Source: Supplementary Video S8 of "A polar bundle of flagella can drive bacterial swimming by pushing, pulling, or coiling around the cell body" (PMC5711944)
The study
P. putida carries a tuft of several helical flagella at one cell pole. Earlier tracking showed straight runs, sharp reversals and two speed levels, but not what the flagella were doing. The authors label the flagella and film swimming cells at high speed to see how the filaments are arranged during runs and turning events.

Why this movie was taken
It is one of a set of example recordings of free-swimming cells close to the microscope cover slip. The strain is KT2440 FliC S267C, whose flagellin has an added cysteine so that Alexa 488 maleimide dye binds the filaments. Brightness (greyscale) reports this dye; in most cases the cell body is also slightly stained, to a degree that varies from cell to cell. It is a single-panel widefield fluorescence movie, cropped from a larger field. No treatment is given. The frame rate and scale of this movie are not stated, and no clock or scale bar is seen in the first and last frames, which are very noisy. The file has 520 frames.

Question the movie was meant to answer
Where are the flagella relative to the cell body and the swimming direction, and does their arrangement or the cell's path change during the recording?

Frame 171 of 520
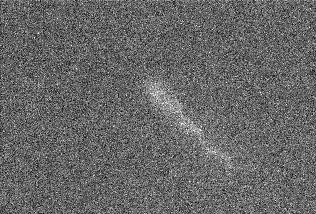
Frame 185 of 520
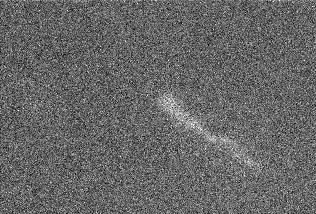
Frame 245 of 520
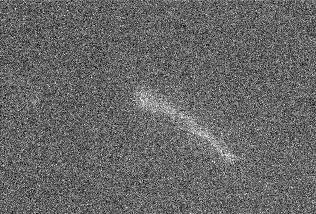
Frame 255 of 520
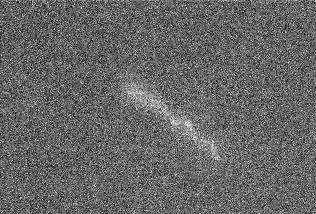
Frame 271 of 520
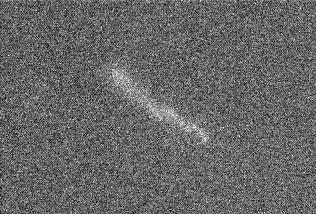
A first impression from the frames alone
The tuft bends off axis while idle, and pushing thrust straightens it instead of buckling it. Frames: during the stop the tuft swings to as much as about 35 degrees from the body axis, hinging at its base. Between frames 193 and 208 the body also seems to tilt slightly the opposite way. Once the cell backs off, the tuft falls into line within about ten frames and the departure is close to a backtrack. Known: in Vibrio, compressive load at the start of a pushing run buckles the single hook and produces a large flick. Inference: here the bend appears with no visible thrust and vanishes under push, so several hooks side by side may resist buckling, or the bend may be a relaxed or torque-driven shape. Opposite swings of body and tuft would point to an internal hinge torque rather than drift of the whole cell.

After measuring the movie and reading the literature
A stopped flagellar tuft kinks, then realigns
In one swimming soil bacterium, the tail tuft kinked about 32 degrees off the body axis while its motors were stopped and returned to the ordinary swimming wobble soon after it began to push; a second cell showed a similar kink around a stop before a pulling run, but a third stayed nearly straight in its stops, and the cause is untested.

The cause of the kink is untested: no torque, hook stiffness, filament count or depth could be measured, and one piece of the comparison evidence goes against the simplest cause.

A Pseudomonas putida cell enters with its tuft leading (pulling), slows, stops, and backs away with the body leading (pushing). A two-segment fit gives 5±6 degrees between body and tuft in the pull, 27-35 in frames 202-221, and -1±8 in the later push; single frames agree. Synthetic straight cells with a rotating helix and the same noise stay within about 5 degrees. The bend is real, though single run frames reach 22-24 degrees, so it stands out by duration as much as by size.

Its timing differs from the first description. The bend is already 23 degrees at frame 188, falls to zero at 195 and returns to 33 by 205, while the helix advances about one pitch; the helix is still only from about 205 to 221. Much of the swing at 193-208 may thus be a kinked tuft carried slowly round. Opposite swings of body and tuft fit this as well as a hinge torque.

Push motion returns from about frame 222 with a 26 degree bend left. The bend had already eased from 35 to 27. It then passes through zero to -11 by 234 and goes on as a wobble no smaller than that of the pull. The cell nearly retraces its course, without a flick: 1 of 1 such restart.

The other movies are mixed. In S3, a stop before a pulling run (caption), the bend averages 33-35 and peaks at 43-49, then collapses by frame 81. This weakens the idea that push is needed. But the bend was small at 61-67, when filaments were sharply resolved, and largest when they blurred, so it may belong to the restart. In S6 the stops look nearly straight; S7 could not be resolved.

Relaxed hooks that soften and restiffen, known from E. coli (PMC9133114), remain the leading inference at about 45%. Push alone, an interrupted wrap, shared hook load and unbundling remain open. The source paper reports stops and disassembly and uses this movie only as a pull-push example, with no angle. A model's aligned tuft in a pause follows wrapping (PMC9021275) and is not refuted. What is new is one measured record, in two dimensions.

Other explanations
Shares overlap, because several may contribute.
1. Push thrust itself straightens the tuft (first reader), about 20%. For: most of the fall follows push onset. Against: S3 loses a similar kink before a pulling run (direction from caption); push wobble is not below pull wobble; some decline precedes rotation. Not excluded, as S3's restart was not timed.
2. Several parallel hooks resist compressive buckling, about 15%. For: push began with a 26 deg bend and no flick followed, 1 of 1 event. Against: no single-flagellum comparison, load or filament count; untested.
3. Interrupted start of wrapping, about 15%. For: the paper says pull-to-wrapped begins with strong bending of the bundle near the pole, and S8's bend began while the puller was slowing. Against: the tuft stayed extended and the cell left as a pusher. Untested.
4. Rolling of a constant kink in projection, about 10%. For: the 187-204 swing goes with about one turn of the helix; a rolling kink also makes body and tuft swing oppositely, so that does not prove a hinge torque. Against: over many run cycles bends stay mostly within ±18, with extremes 22-24.
5. Unbundling or wall drag, about 15%. For: splaying in S3, S6 and S7; cells near the cover slip. Against: in S8 the tuft looks like one thin helix in the stop (by eye).
6. Fit, helix-phase or noise artefact, under 3%.

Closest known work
Nearest opened: PMC9133114 (passages). E. coli hook is soft when torsionally relaxed and stiffens under torsion; discusses the Vibrio flick. Same: soft when idle, stiff when driven. Differs: bead assay on single hooks, no swimming tuft. Left as new: one angle-against-time record of a tuft kinked in a stop and entering push without a flick.
PMC9021275 (opened): one-flagellum model based on P. putida. Push, pull and pause without wrapping give 0 or 180 deg turns, in agreement. It says the relaxed flagellum aligns with the body during a pause; that passage concerns a pause after wrapping, so these cells differ from it without refuting it.
PMC6126814 (opened, passages): hook length, bundle stability and wobble in Salmonella; no idle kink in the passages read.
PMC9765564 (opened, passages): P. putida stator mutants; no body-tuft angle in the passages read.
PMC9198570 (abstract only): Rhodobacter filament changes form during stops. PMC7010408 (abstract only): fast reorientation in magnetotactic cocci. The Vibrio flick paper (Son 2013) was met only as cited.

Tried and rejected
Tests the claim needs and not run: hook stiffness or length mutants, three-dimensional tracking, single-flagellum cells, many reversals relating bend to turn angle (none possible here); timing motor restart in S3, fitting S6 and S7, and fitting wobble in S1 and S2 (possible, but calls used up). Failed runs: a check printed nothing; the first S3 fit failed before frame 59, redone in a check. Withdrawn: S3 as a deciding test against push-straightening; 'whenever torque lapses, whichever way the cell was swimming'; opposite swings as proof of hinge torque. Calibration: pitch ~32 px against the paper's 2.0 µm suggests ~0.063 µm/px and about 300 frames/s; rough inference, so times stay in frames.

